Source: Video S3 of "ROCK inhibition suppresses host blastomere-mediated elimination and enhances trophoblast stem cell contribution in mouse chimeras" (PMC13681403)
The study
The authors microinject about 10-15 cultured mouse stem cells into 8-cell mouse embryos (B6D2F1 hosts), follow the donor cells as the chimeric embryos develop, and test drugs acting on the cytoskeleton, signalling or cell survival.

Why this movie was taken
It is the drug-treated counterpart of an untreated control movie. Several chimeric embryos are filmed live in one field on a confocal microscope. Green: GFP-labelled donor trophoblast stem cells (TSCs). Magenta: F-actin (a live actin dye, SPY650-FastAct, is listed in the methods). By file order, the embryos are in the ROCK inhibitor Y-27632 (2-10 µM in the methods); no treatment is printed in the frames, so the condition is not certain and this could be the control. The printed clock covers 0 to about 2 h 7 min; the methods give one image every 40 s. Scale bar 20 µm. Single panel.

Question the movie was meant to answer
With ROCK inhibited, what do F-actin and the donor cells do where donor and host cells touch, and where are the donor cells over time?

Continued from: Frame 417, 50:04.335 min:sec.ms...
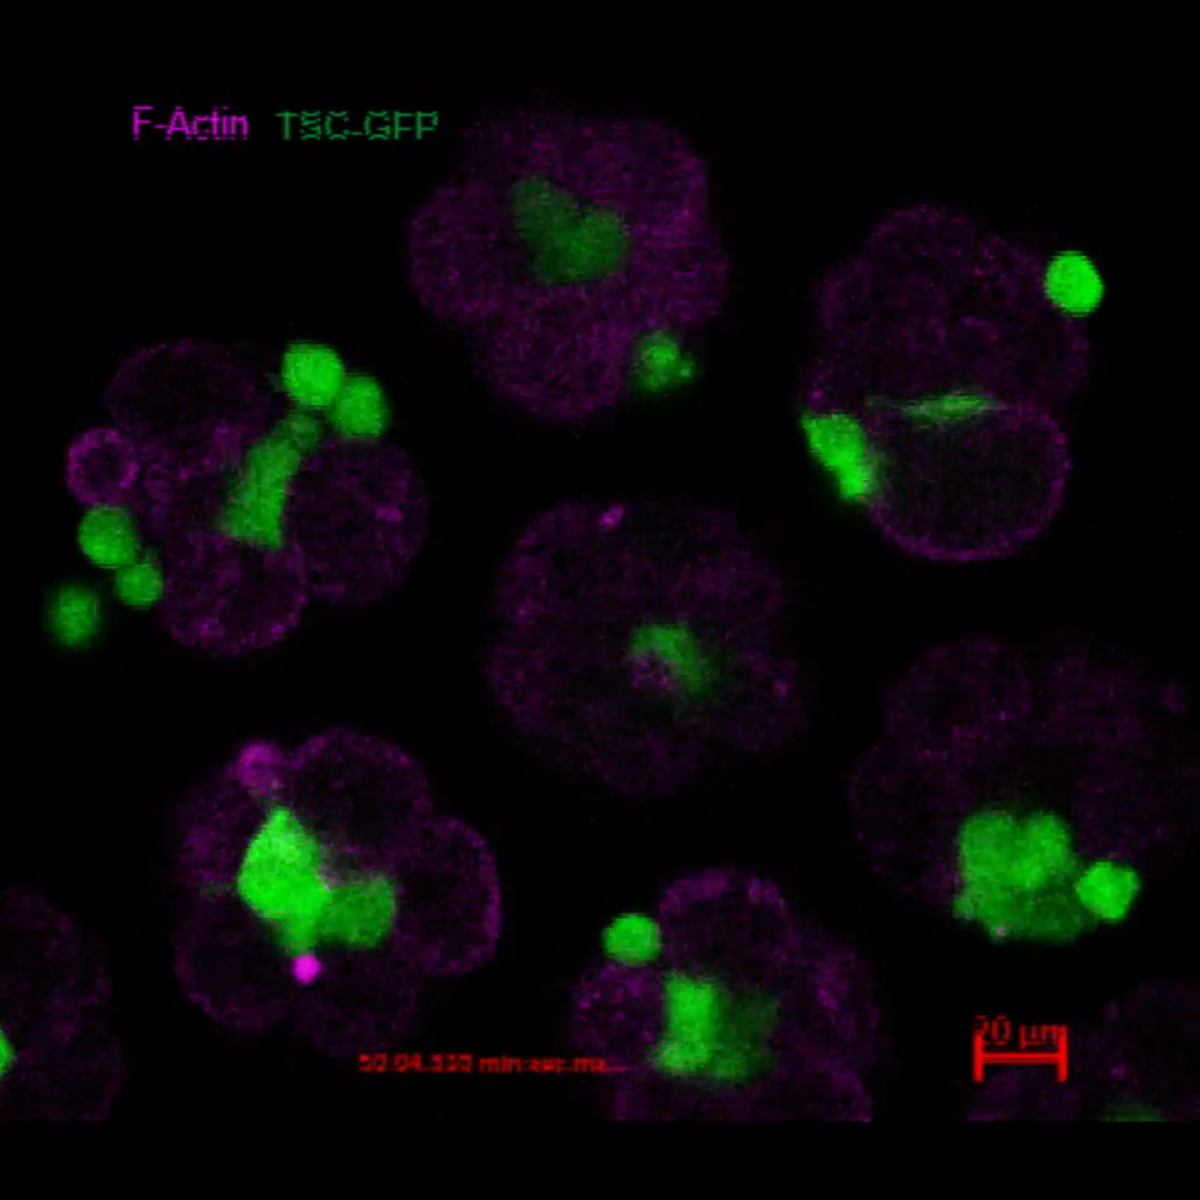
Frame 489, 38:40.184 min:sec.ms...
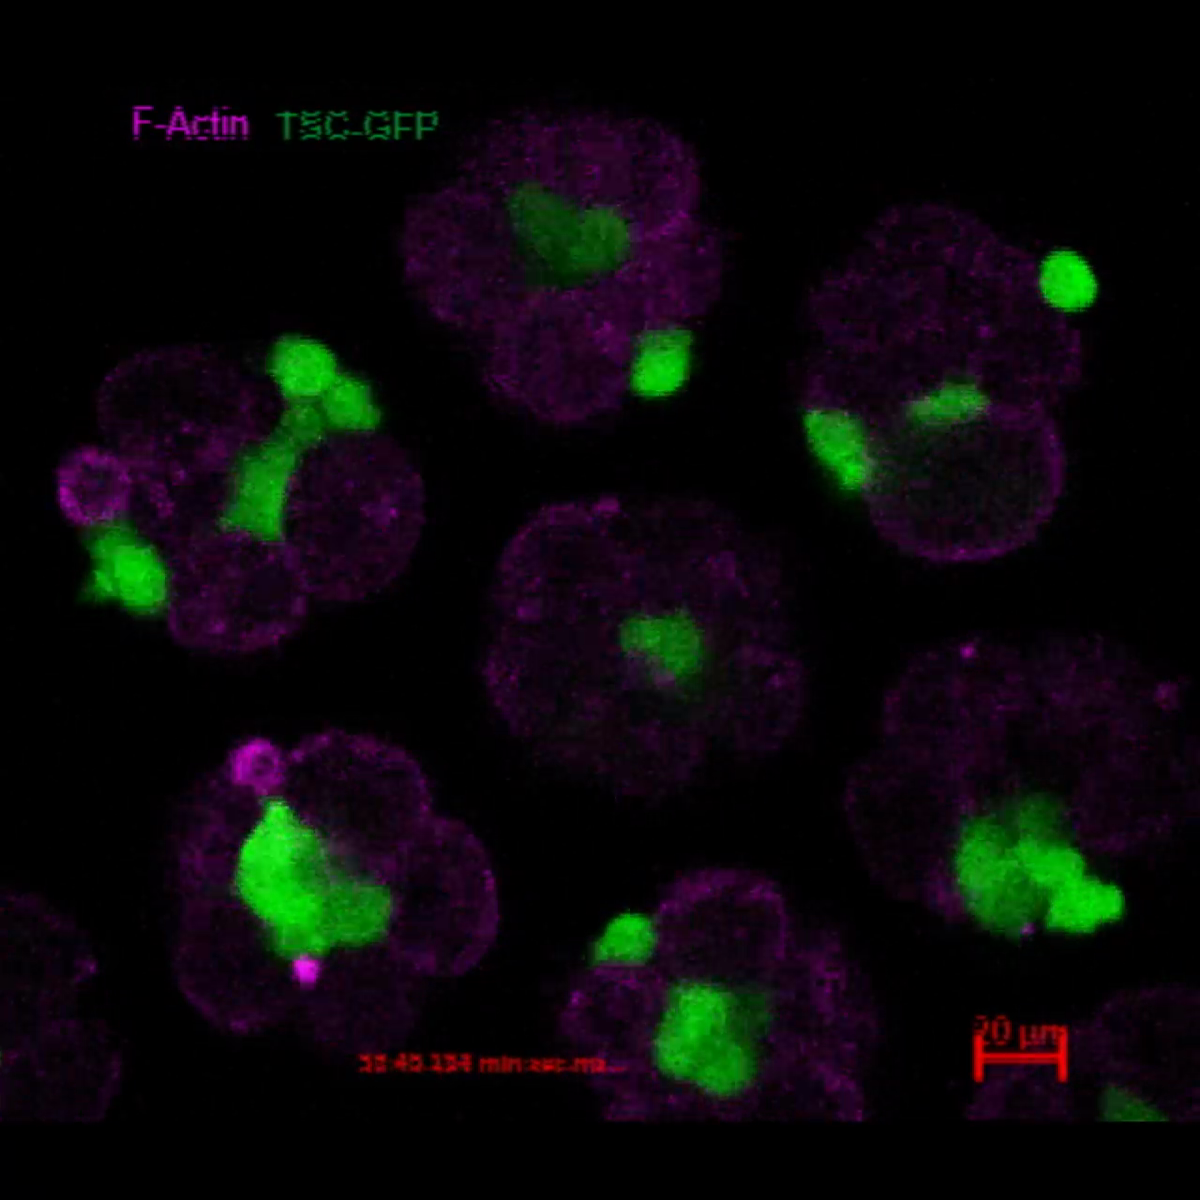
In clock order, from 36:43 to 50:04, surface donor TSCs lose contact with one another faster than they change position. Beside the left embryo, an irregular clump resolves within a few minutes into rounder cells. By 41 min a dim outlying donor is distinct, and it then sharpens, partly by coming into focus. This fits weak donor-donor adhesion. The top embryo's surface donor goes from compact to two-lobed, then dim with small satellites, suggesting blebbing or fragmentation, although focus also changes.

Interior donors hold their places: one stays elongated between the left blastomeres, with a small lobe bridging toward surface donors. Between the upper-right blastomeres, the GFP structure starts plump and thins, as a flattened donor body would when the plane leaves it.

In the lower-left embryo, a ring of F-actin at the embryo's outer edge encloses a GFP-negative body a little over 10 µm wide, probably a polar body; it is separate from the actin in the notch between the donors. The bright spot below the donors persists. In the central embryo, a weaker F-actin patch lies against the interior donor. Hosts remain lobed.

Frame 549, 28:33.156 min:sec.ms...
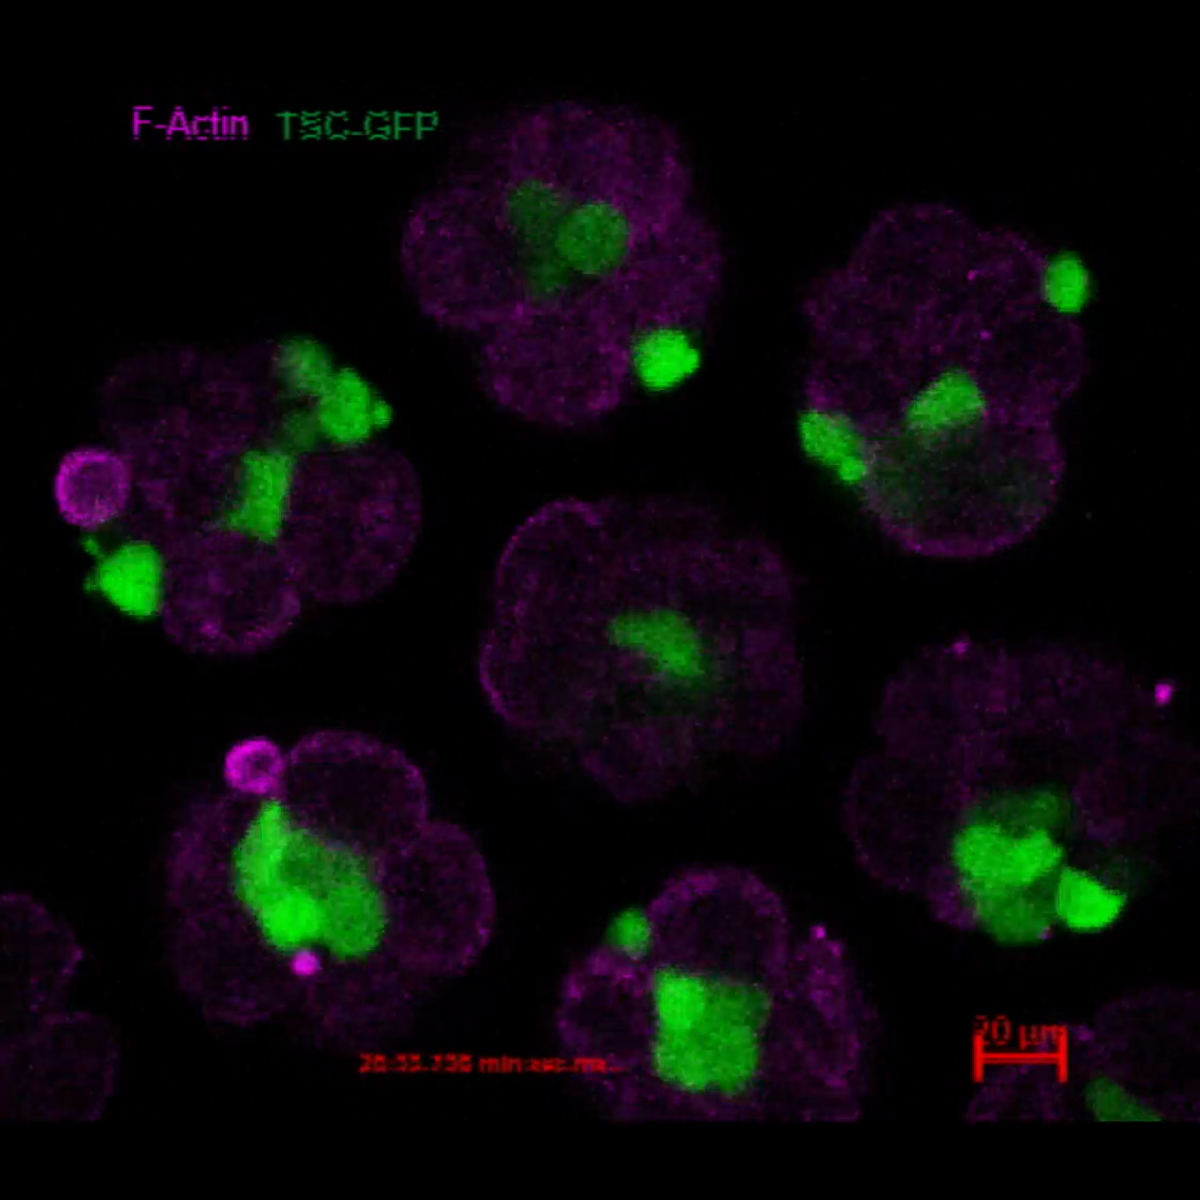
In clock order, from 25:36 to 36:43, donor TSCs bring their surfaces together while staying in place. In the left embryo, the interior donor is joined to the surface donors only by a dim neck at first; by about 31 min the link is bright and continuous. This is probably a lobe extending through the gap between blastomeres, although an upper donor brightens too, so focus contributes. In the lower-right cluster, the separate outer donor rounds up, then stretches against its neighbour by about 33 min. Between the upper-right blastomeres, the donor flattens from plump to thin, further supporting a cell body.

The top embryo's lobed surface donor becomes compact, so its later satellites may reflect reversible blebbing rather than fragmentation. Blebs usually need ROCK-driven contractility, so they would sit awkwardly with full inhibition.

F-actin beside the lower-right cluster swells to a patch about 10 µm across, near five times the host level, at 31 to 33 min and is fading by 36:43: transient contact actin, or a GFP-negative cell crossing focus. A weaker patch appears against the central embryo's interior donor at about 30 min. The polar-body-like rings and the bright spot persist, and hosts stay lobed.

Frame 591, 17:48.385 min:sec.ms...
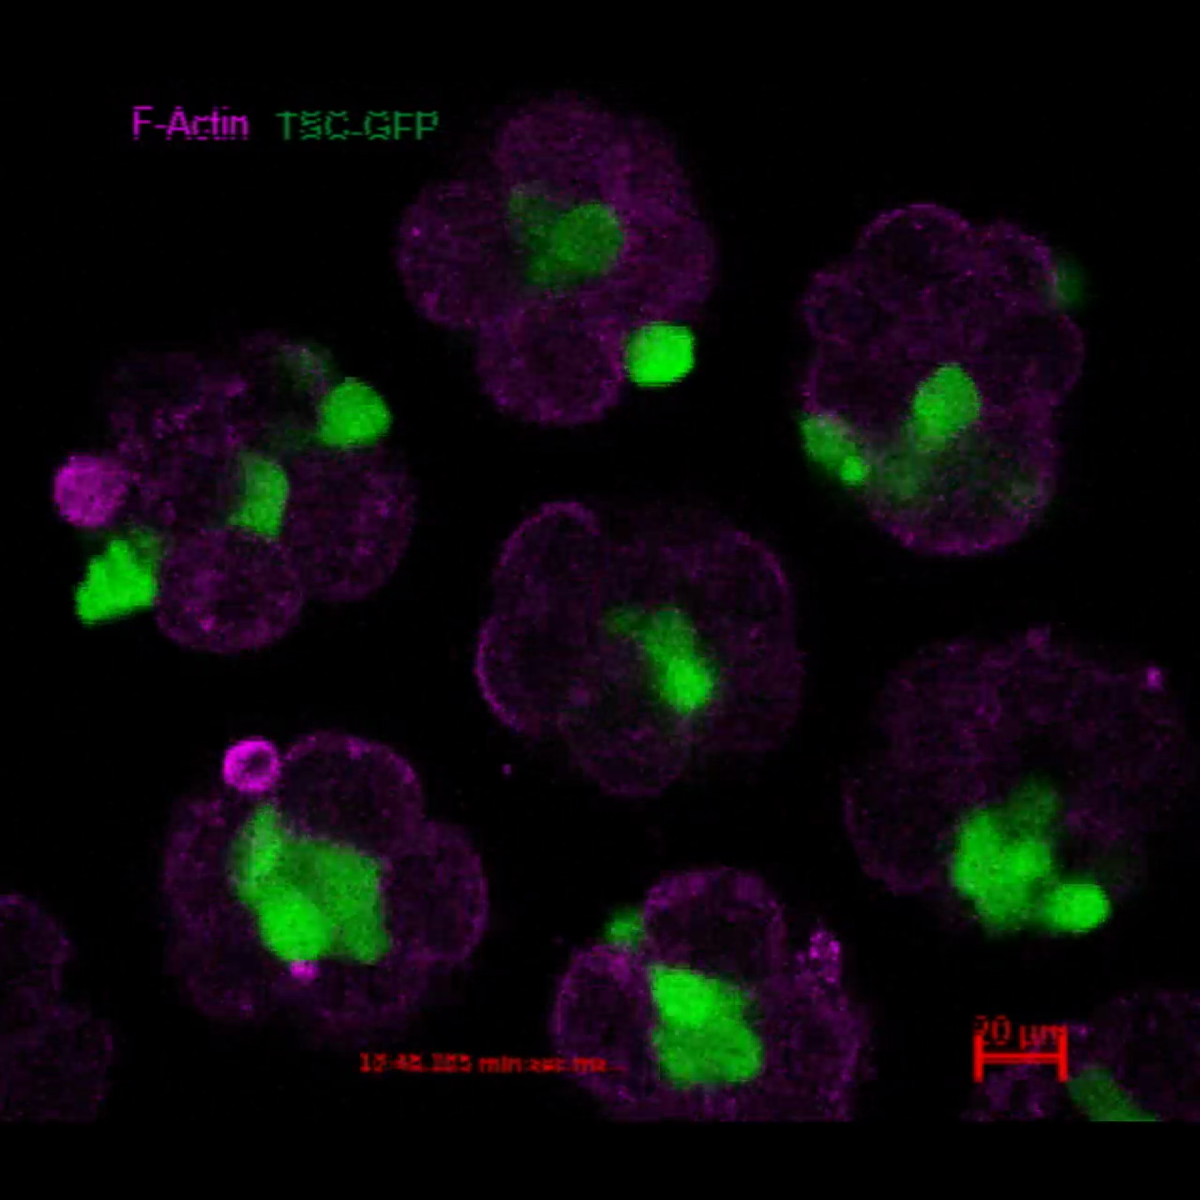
In clock order, from 17:48 to 25:36, the surface donor TSCs remodel their edges while the interior donors stay lodged among blastomeres. Beside the left embryo, the lower surface donor goes from angular to broad and ragged by about 22 min, then gathers into a compact body with fine projections. The upper one turns from smooth to knobbed after about 24 min. The top embryo's surface donor also becomes lobed before the compaction noted earlier, which supports reversible blebbing or protrusion and argues against fragmentation. Such active edges need cortical actin turnover but do not reveal how much ROCK activity remains.

The left interior donor lengthens from a short block, probably by spreading along the gap between hosts. In the lower-left embryo, the F-actin spot at the donors' edge brightens. Yet the polar-body-like sphere on the left embryo changes from filled to ringed, a dim surface donor on the upper-right embryo brightens, and that embryo's largest blastomere gains a sharp border, as if their equators were entering the plane, so focal drift may explain much of this. No broad actin belt forms around donors, and hosts stay lobed.

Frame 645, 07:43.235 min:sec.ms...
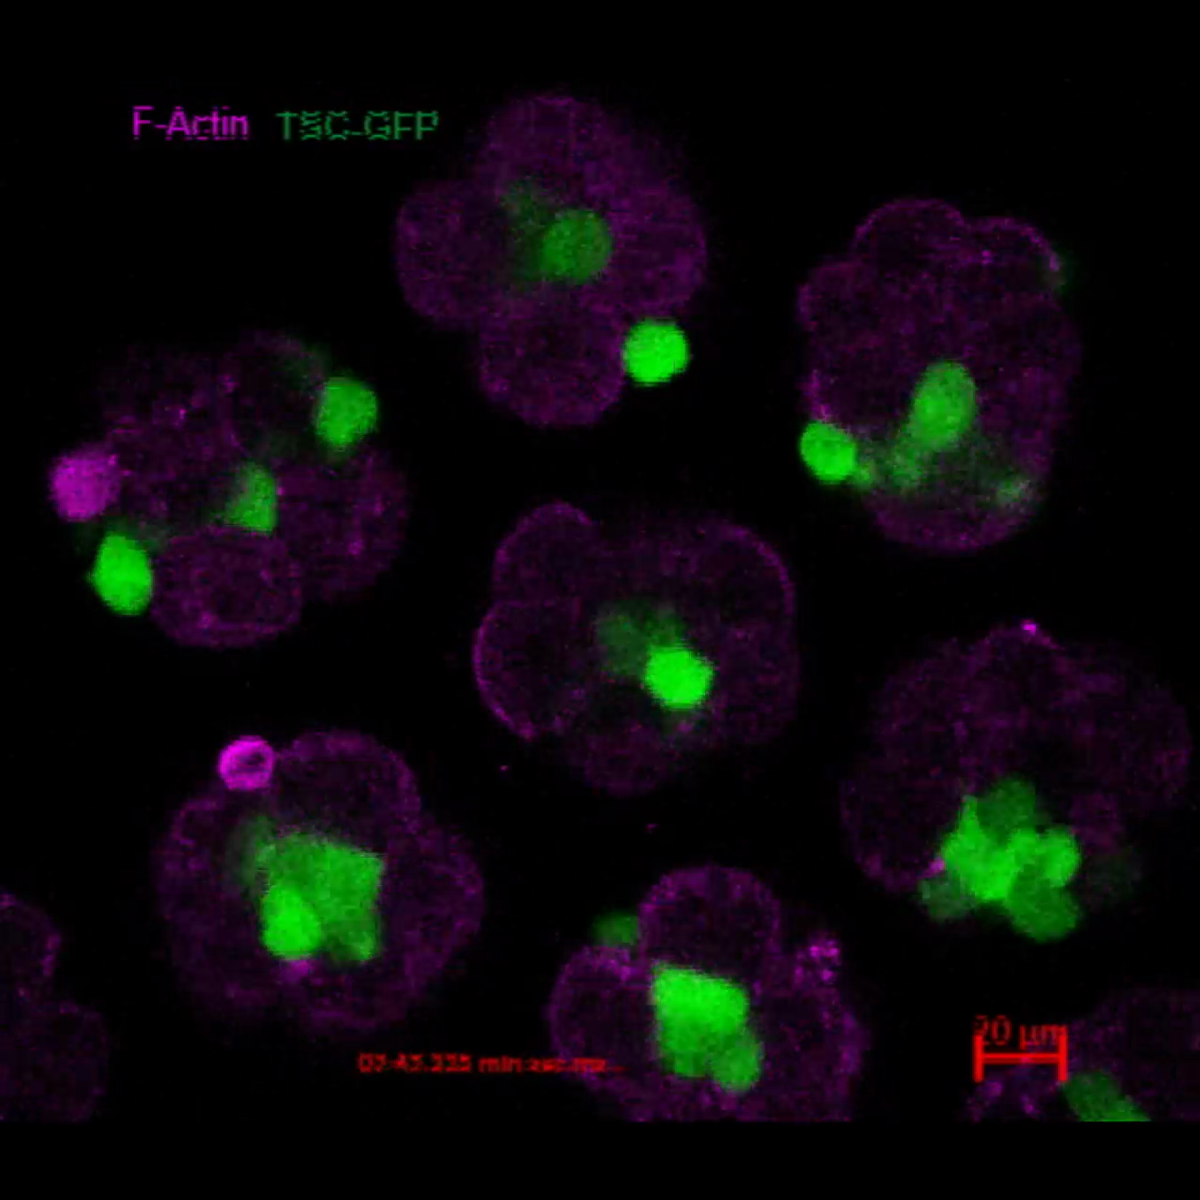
In clock order, from 07:47 to 17:48, donor TSCs go from smooth, rounded cells to irregular ones. Beside the left embryo, the lower surface donor stays compact until about 15 min and then turns ragged within about 3 min, probably by blebbing or protruding. The upper-right embryo's surface donor pinches into two lobes by about 13 min. In the lower-right cluster, distinct lobes blend together while one cell shifts outward and stands apart by about 17 min, so the outlying donor noted later probably comes from this cluster. The central donor's link to its dim neighbour strengthens, through spreading or focus.

Most interior and surface donors already hold these positions at 07:47, which argues that they were not expelled during filming. One more surface donor emerges dimly on the upper-right embryo, more like a cell entering the plane than one arriving.

F-actin beside the lower-left donors brightens from a faint patch. Where the lower-right cluster meets its host, a spot about four times the host level is lost by about 13 min, so local contact actin may come and go. That embryo's brighter surface spot lies away from donors. No continuous actin belt marks donor-host contacts, and hosts stay lobed.

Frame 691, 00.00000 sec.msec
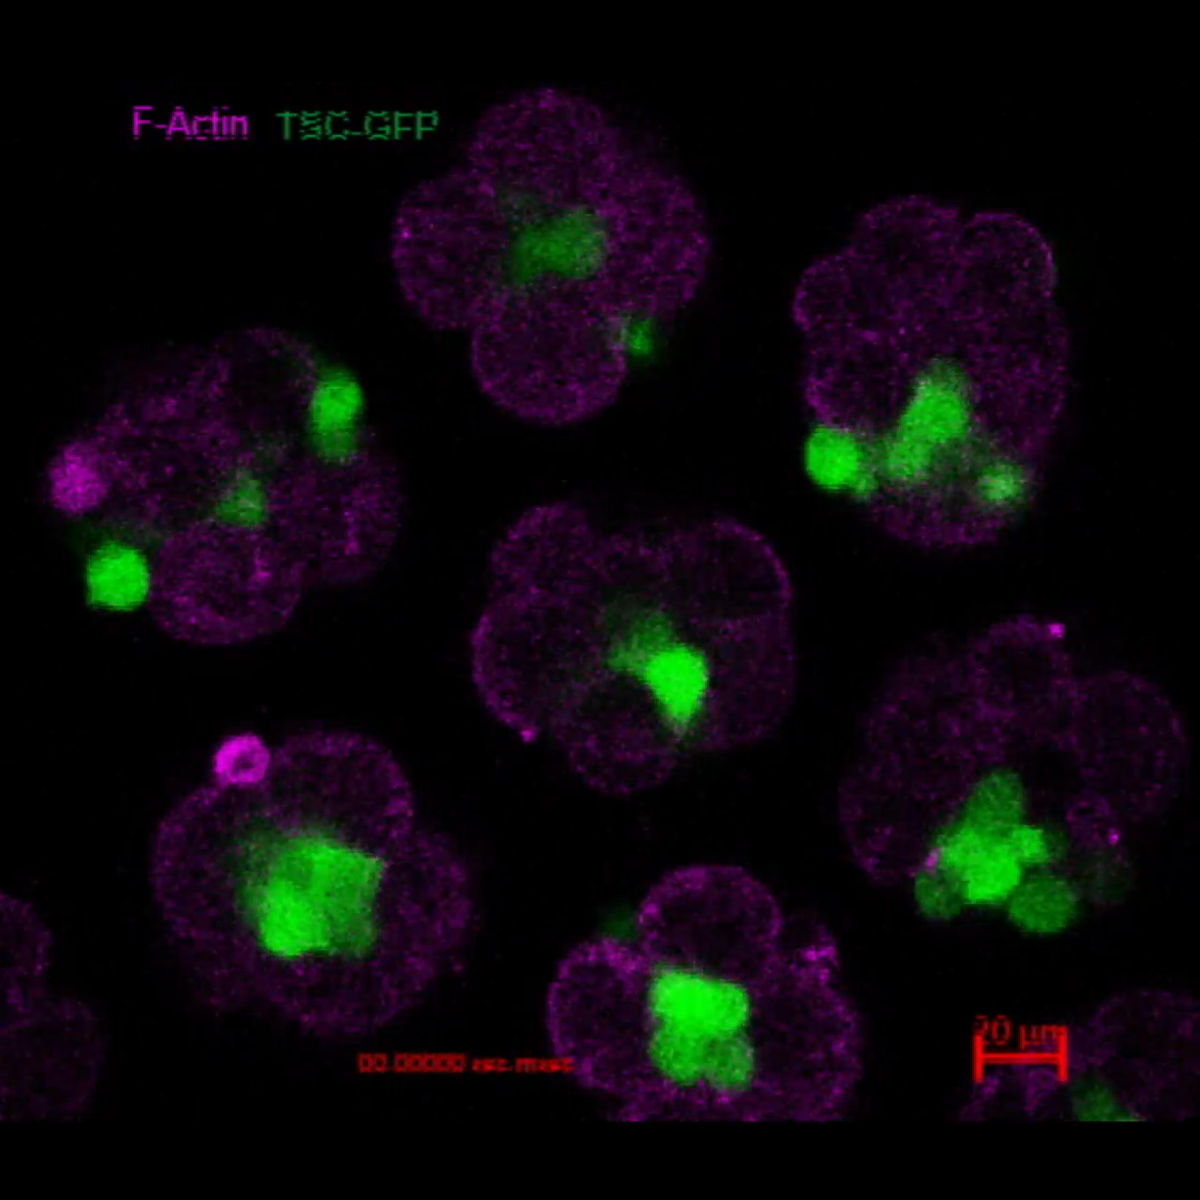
In clock order, from 0 to 07:47, the donor TSCs are already at their interior and surface sites when recording begins, so any initial sorting came before the movie. Their shapes are labile from the start. The central donor tapers into the gap between blastomeres, then rounds by about 6 min as its link to the dim neighbour weakens. The left embryo's upper surface donor goes from two-lobed to compact, so the smooth state at 07:47 was itself transient, not the donors' starting form.

The top embryo's surface donor grows abruptly from a dim sliver to a full sphere by about 4.5 min, probably by entering focus.

F-actin beside the lower-left donors is absent at first and appears faintly by about 4 min, through assembly or focal drift. Where the lower-right cluster meets its host, by contrast, a spot four to five times the host level is present from the first image and holds throughout, a probable contact site. That embryo's bright surface spot vanishes near 5 min while a weaker neighbour remains, so these are two structures.

No actin belt surrounds donors, and hosts stay lobed. This fits weak contractility but needs the control to implicate ROCK.

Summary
In 8-cell embryos, E-cadherin adhesion and cortical actomyosin flatten blastomeres together; wild-type contact angles rise from about 87° to 147° over the 8-cell stage and less without myosin II-A (PMC8096435). ROCK supports the contractile part. I read events by the printed clock, which runs backward here in steps of about 67 s.

At 0 min, donor TSCs already lay among or against blastomeres in all seven well-seen embryos, and others sat on surfaces. Until about 50 min most interior groups persisted while donors lengthened, rounded, joined or separated within minutes. By 2:06, interior GFP was lost or faint in most embryos. Two donors remained among the lower-left blastomeres, and the lower-right cluster had become angular.

Focal drift explains much of this. A polar-body-like sphere turns from filled to ringed and then disappears, and one surface donor brightens from nothing to a plateau and dims again. Host F-actin falls by about half, but it falls almost as much in the control film, so that loss is not a drug effect. Host outlines change little, with no clear compaction.

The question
The movie answers this partly. The paper's text assigns it to ROCK inhibition. No continuous F-actin belt or cup forms where donors touch hosts, but discrete patches do: at the lower-right cluster from 0 to about 10 min and again around 31 to 33 min, beside the central interior donor from about 30 to 58 min, and at the lower-left donors. Their owner is unresolved.

The control film differs clearly. The share of donor GFP area with F-actin above three times the host level rises there from under 10% to about 37% near 1:15, but stays below 4% here. Two marked, F-actin-rich control donors vanish from the plane by about 1:50. Low F-actin at and in donors therefore fits ROCK inhibition, although these are single films with different planes and perhaps gains.

Donors occupy interior and surface sites from the start, and I see no complete expulsion. Retention is not shown: in-plane GFP area rises slightly to 45 min and then halves, and one plane cannot separate loss from drift.

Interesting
1. Donor-associated F-actin is heterogeneous. The lower-left spot, about 6 µm wide, is visible from about 4 min to 1:28, brightens and fades smoothly, and ends drawn out in a cleft between two hosts. It could be a contact, a division remnant or a polar-body fragment crossing focus. The notch actin between these donors is separate from the polar-body-like ring at the embryo's edge. Confidence is moderate; donor-only LifeAct, E-cadherin and midbody staining would test it.

2. Donors deform within minutes, with ragged or multilobed edges. This could be blebbing, which depends on Rho-driven myosin II contraction of the cortex (PMC5425256) and would suggest residual ROCK activity, or actin-driven protrusion. Confidence is high for the deformation, low for the mechanism. Faster volumetric imaging with phospho-myosin staining and blebbistatin would help.

3. The upper-right embryo's large blastomere, about 45 by 35 µm in section, is close to an eighth of its 73 µm embryo by volume. It is probably an ordinary 8-cell blastomere cut at its equator, its border sharpening from about 13 min as the plane drifts; the smaller profiles would be off-centre cuts or 16-cell daughters. Confidence is moderate; membrane and nuclear z-stacks would decide.

